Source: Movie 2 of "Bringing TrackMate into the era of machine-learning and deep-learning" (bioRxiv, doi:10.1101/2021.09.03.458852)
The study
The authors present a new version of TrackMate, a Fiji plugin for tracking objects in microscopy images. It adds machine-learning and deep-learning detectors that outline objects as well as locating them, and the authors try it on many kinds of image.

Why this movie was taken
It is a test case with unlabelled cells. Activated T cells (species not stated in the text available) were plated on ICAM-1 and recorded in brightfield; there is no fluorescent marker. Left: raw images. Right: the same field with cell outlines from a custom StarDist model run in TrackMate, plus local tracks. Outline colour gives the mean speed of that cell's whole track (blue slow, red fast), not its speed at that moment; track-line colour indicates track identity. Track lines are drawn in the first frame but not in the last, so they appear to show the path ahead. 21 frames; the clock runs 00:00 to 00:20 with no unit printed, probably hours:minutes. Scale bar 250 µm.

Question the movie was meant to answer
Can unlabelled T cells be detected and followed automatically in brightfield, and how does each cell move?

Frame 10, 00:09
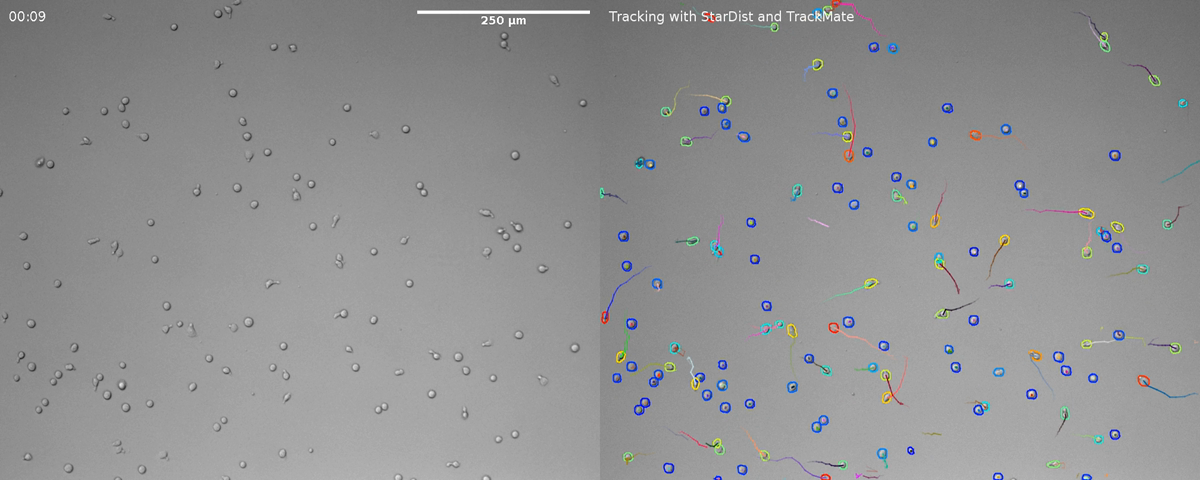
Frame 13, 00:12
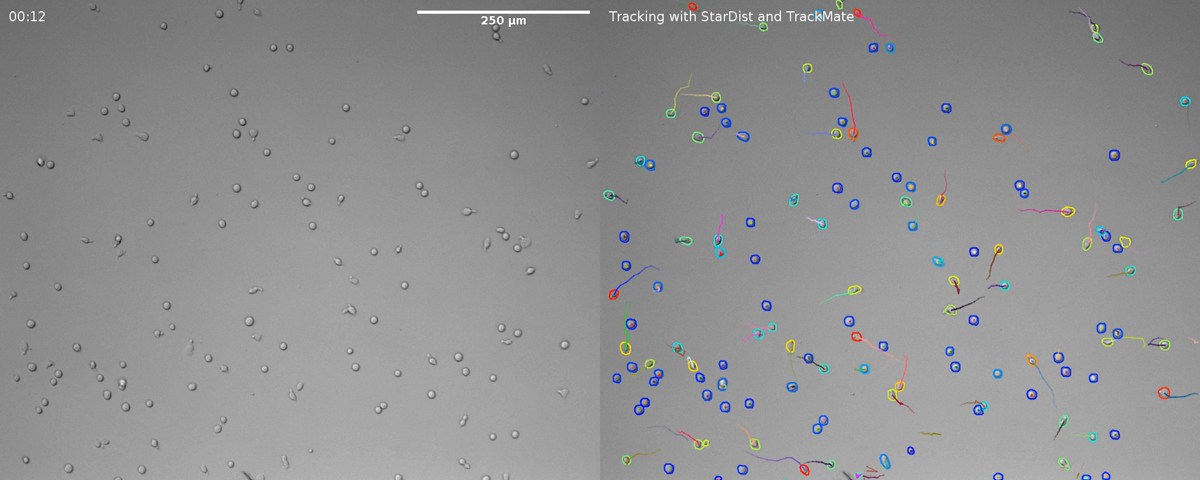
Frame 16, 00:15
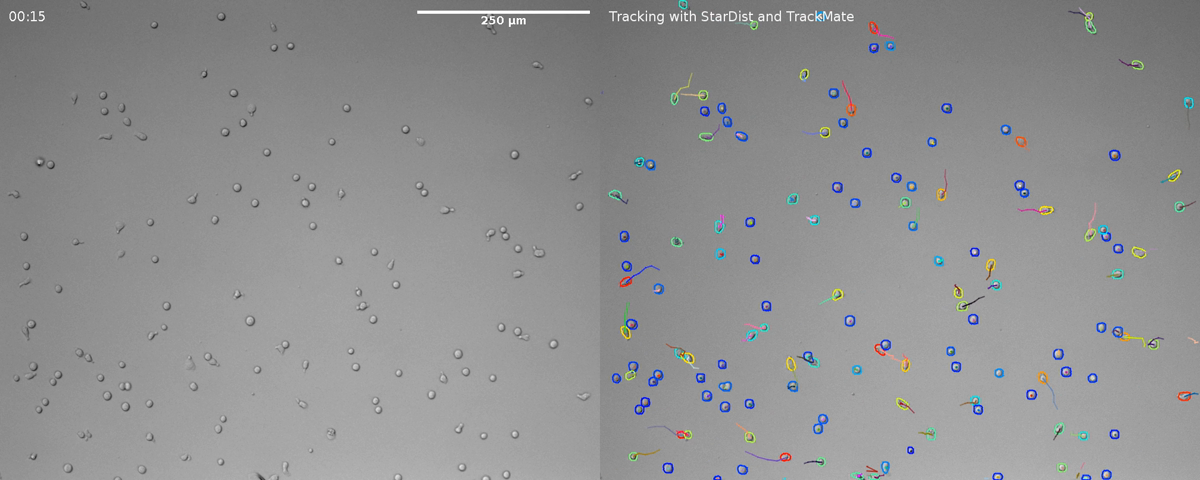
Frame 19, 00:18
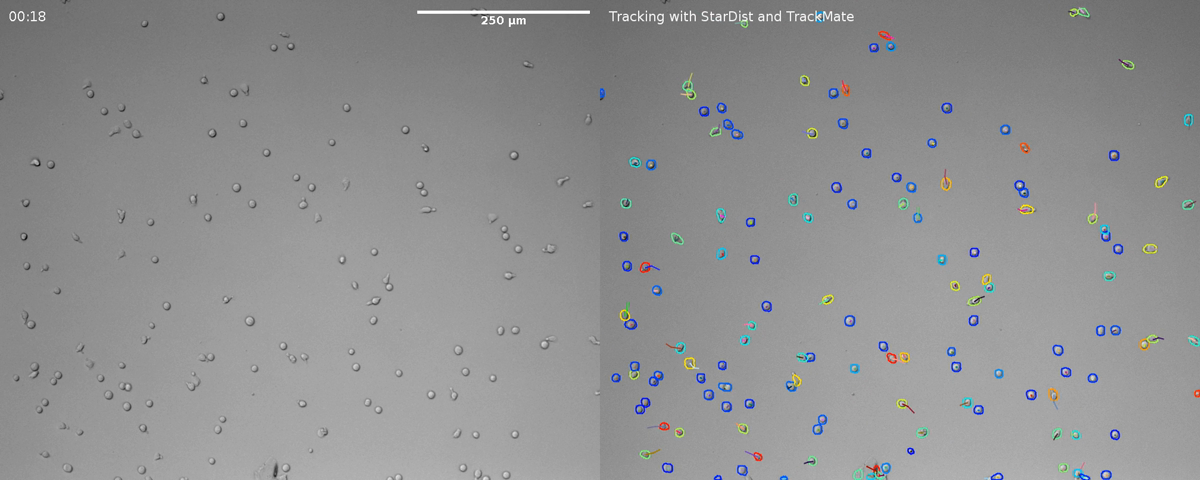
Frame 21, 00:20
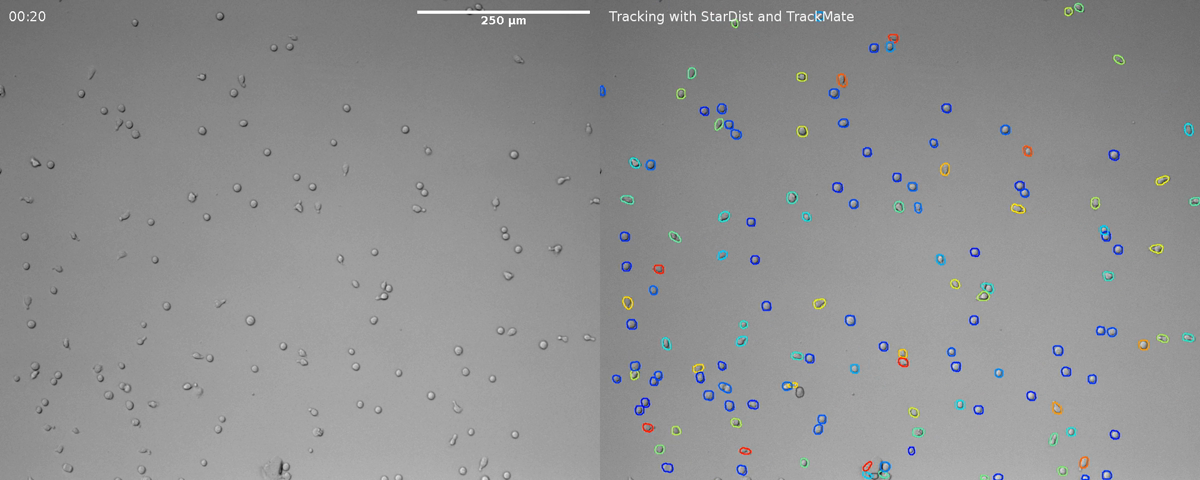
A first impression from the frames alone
A newly landed T cell slows gradually to near arrest instead of stopping at once or gliding steadily. Seen: after it appears, its steps along the common glide direction shrink from about 8 µm to 4-5, then about 2, and about 1 µm per clock unit by the end, without clear polarisation until perhaps a slightly oval outline in the last frame. The notes describe only its first displacement as drift. Established: LFA-1 adhesion can strengthen through affinity change and clustering. Inference: this could be adhesion building up bond by bond on ICAM-1 under a weak drag, a cell-surface attachment clock readable without labels. A fading local current or the cell sinking closer to the glass are alternatives.

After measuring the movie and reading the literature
A settling T cell drifts, then slows down
One of six T cells seen landing on an adhesive surface kept sliding and gradually lost most of its speed over several minutes, but four others stopped at once, one kept sliding, and cells that had landed long before sometimes slow down in the same way.

First, what is missing: the tests that could name the cause (tracer beads, bare glass, LFA-1 blockade) do not exist in this paper, and the pattern is 1 of 6 landings in 1 movie.

What is seen. A round T cell appears on bare substrate left of centre at clock 00:11 (frame 12). Its steps shrink from 8.5 µm to 0-2 µm per frame over nine intervals (rho -0.80; permutation p 0.003; p 0.034 without the first step), and template matching agrees. Static cells jitter by 0.5 µm. The slowing is real, though jerky, and the cell does not polarise.

One frame earlier an out-of-focus ring lies about 84 µm to the right. Rings precede 5 of 6 landings, each to the right; one landing has no visible ring and one ring no landing. Round moving cells go left in 13 of 17 cases, polarised ones in 14 of 36. A weak leftward current is the likely reason, but that is inference. Brightness keeps changing for two frames after landing, so the first large steps are probably partly sinking.

Is it adhesion building up? Of the other landings, four stop within one frame and one glides on to the end. Among 24 other moving round cells, 7 show an equally strong ten-frame slow-down and 9 the mirror-image speed-up. Against that comparison, those cells had many windows each: per window the rate is 16 of 183, about 9%, and in the leftward-only measure just 2 of 15 gliders pass the same strict test. Coincidence is therefore plausible, not shown. Of 9 other leftward gliders in the same frames, 3 slow by over 70% and 6 do not, which argues against a field-wide fading current but leaves a local one open.

The clock carries no unit. The earlier paper on the T-cell dataset gives 30 s intervals for 10 min, which fits 21 frames; the time constant would then be near 2.6 min.

The passages and Fig. 2b of the source paper do not report or plot landing, drift or deceleration. T-cell slowing to arrest with LFA-1 activation within 10 s under flow, and strengthening over minutes, are known. Left as new would be minutes-long slowing on plain ICAM-1 in near-still medium; with one cell it cannot be separated from ordinary stop-go gliding. The observation stands; its reading as an adhesion clock is undecided. Many landings tracked with beads, on bare glass and with LFA-1 blocked would decide it.

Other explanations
1. Integrin adhesion builds up bond by bond against drag (first reader). About 28%. FOR: trend survives removal of the first step (p 0.034); a landing-locked slow-down has only about a 9% per-window rate among established cells; minute-scale strengthening after arrest is established (PMC3654224). AGAINST: 4 of 6 landings stop within a frame and 1 glides on for 7 steps; established cells can decelerate alike. Untested: no blockade, bare glass or beads.
2. Sinking through the near-wall shear layer. Likely contributes to the first 1-2 steps (about 70%); about 12% as the whole cause. FOR: ghost 84 µm upstream one frame earlier, brightness falling over frames 12-14, and the steady glider also has a big first step. AGAINST: the cell's look is stable from frame 14 while speed still falls.
3. A fading current. About 3% field-wide. Over frames 12-21, of 9 other leftward round gliders, 3 slow by over 70% ((533,270) 5.4 to 1.2; (569,345) 5.5 to 1.2; (268,369) 2.9 to -0.2) and 6 do not ((242,131) 5.9 to 7.3; (235,465) 4.3 to 5.7; (157,448) 4.2 to 6.1; (408,284) 4.0 to 4.2; (493,437) 3.5 to 3.6; the nearest, (262,287), 9.1 to 6.1, a fall by a third). A patchy local current is not excluded.
4. Tracking, drift or compression artefact. About 2%. Two trackers agree; static cells move about 0.5 µm per step.

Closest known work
Nearest: PMC11271479 (opened in passages): T cells go from rolling at about 55 µm/s to 0 within 10 s as LFA-1 is activated (n = 12). Same: gradual LFA-1-linked slowing of a T cell. Differs: venular flow, chemokine, seconds not minutes. What is left as new is only minutes-long slowing on plain ICAM-1 in near-still medium, seen in one cell.
PMC3654224 (opened in passages): review; slow rolling on ICAM-1 by partly active LFA-1, arrest, then minutes of strengthening. The proposed mechanism is there in general form.
PMC2824748 (opened in passages): describes an adhesive-dynamics model in which progressive integrin activation makes the leukocyte decelerate before firm adhesion; chemokine-triggered rolling cells under flow.
PMC7670479 (opened in passages): earlier paper on the T-cell-on-ICAM-1 dataset; mouse CD4+ T cells, 2 µg/mL ICAM-1, unbound cells washed off, 30 s frames for 10 min; compares mean speed and straightness, nothing on landing in the passages read. It cites Roy et al. 2020 (PMC7502589), which is not in the open collection, so the original study is unchecked.
PMC6527389 and PMC10651737 (opened in passages): T cells on ICAM-1 under flow crawl upstream after arrest; passages read do not describe a round cell gliding slowly after settling.

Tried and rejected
Stage drift (at most 1.04 µm in total). Segmentation artefact (template tracking agrees). First step as the only cause (slope still negative without it, p 0.034). Field-wide flow decay (6 of 9 leftward gliders do not slow by over 70%). A law shared by all landings (4 of 6 stop at once, 1 keeps gliding). Candidate newcomers E-J rejected because image strips show them splitting from neighbours or already present. The automatic ghost finder also fired on the clock, the masked top rows, cells and edges; only ring-shaped ghosts confirmed by eye were used.

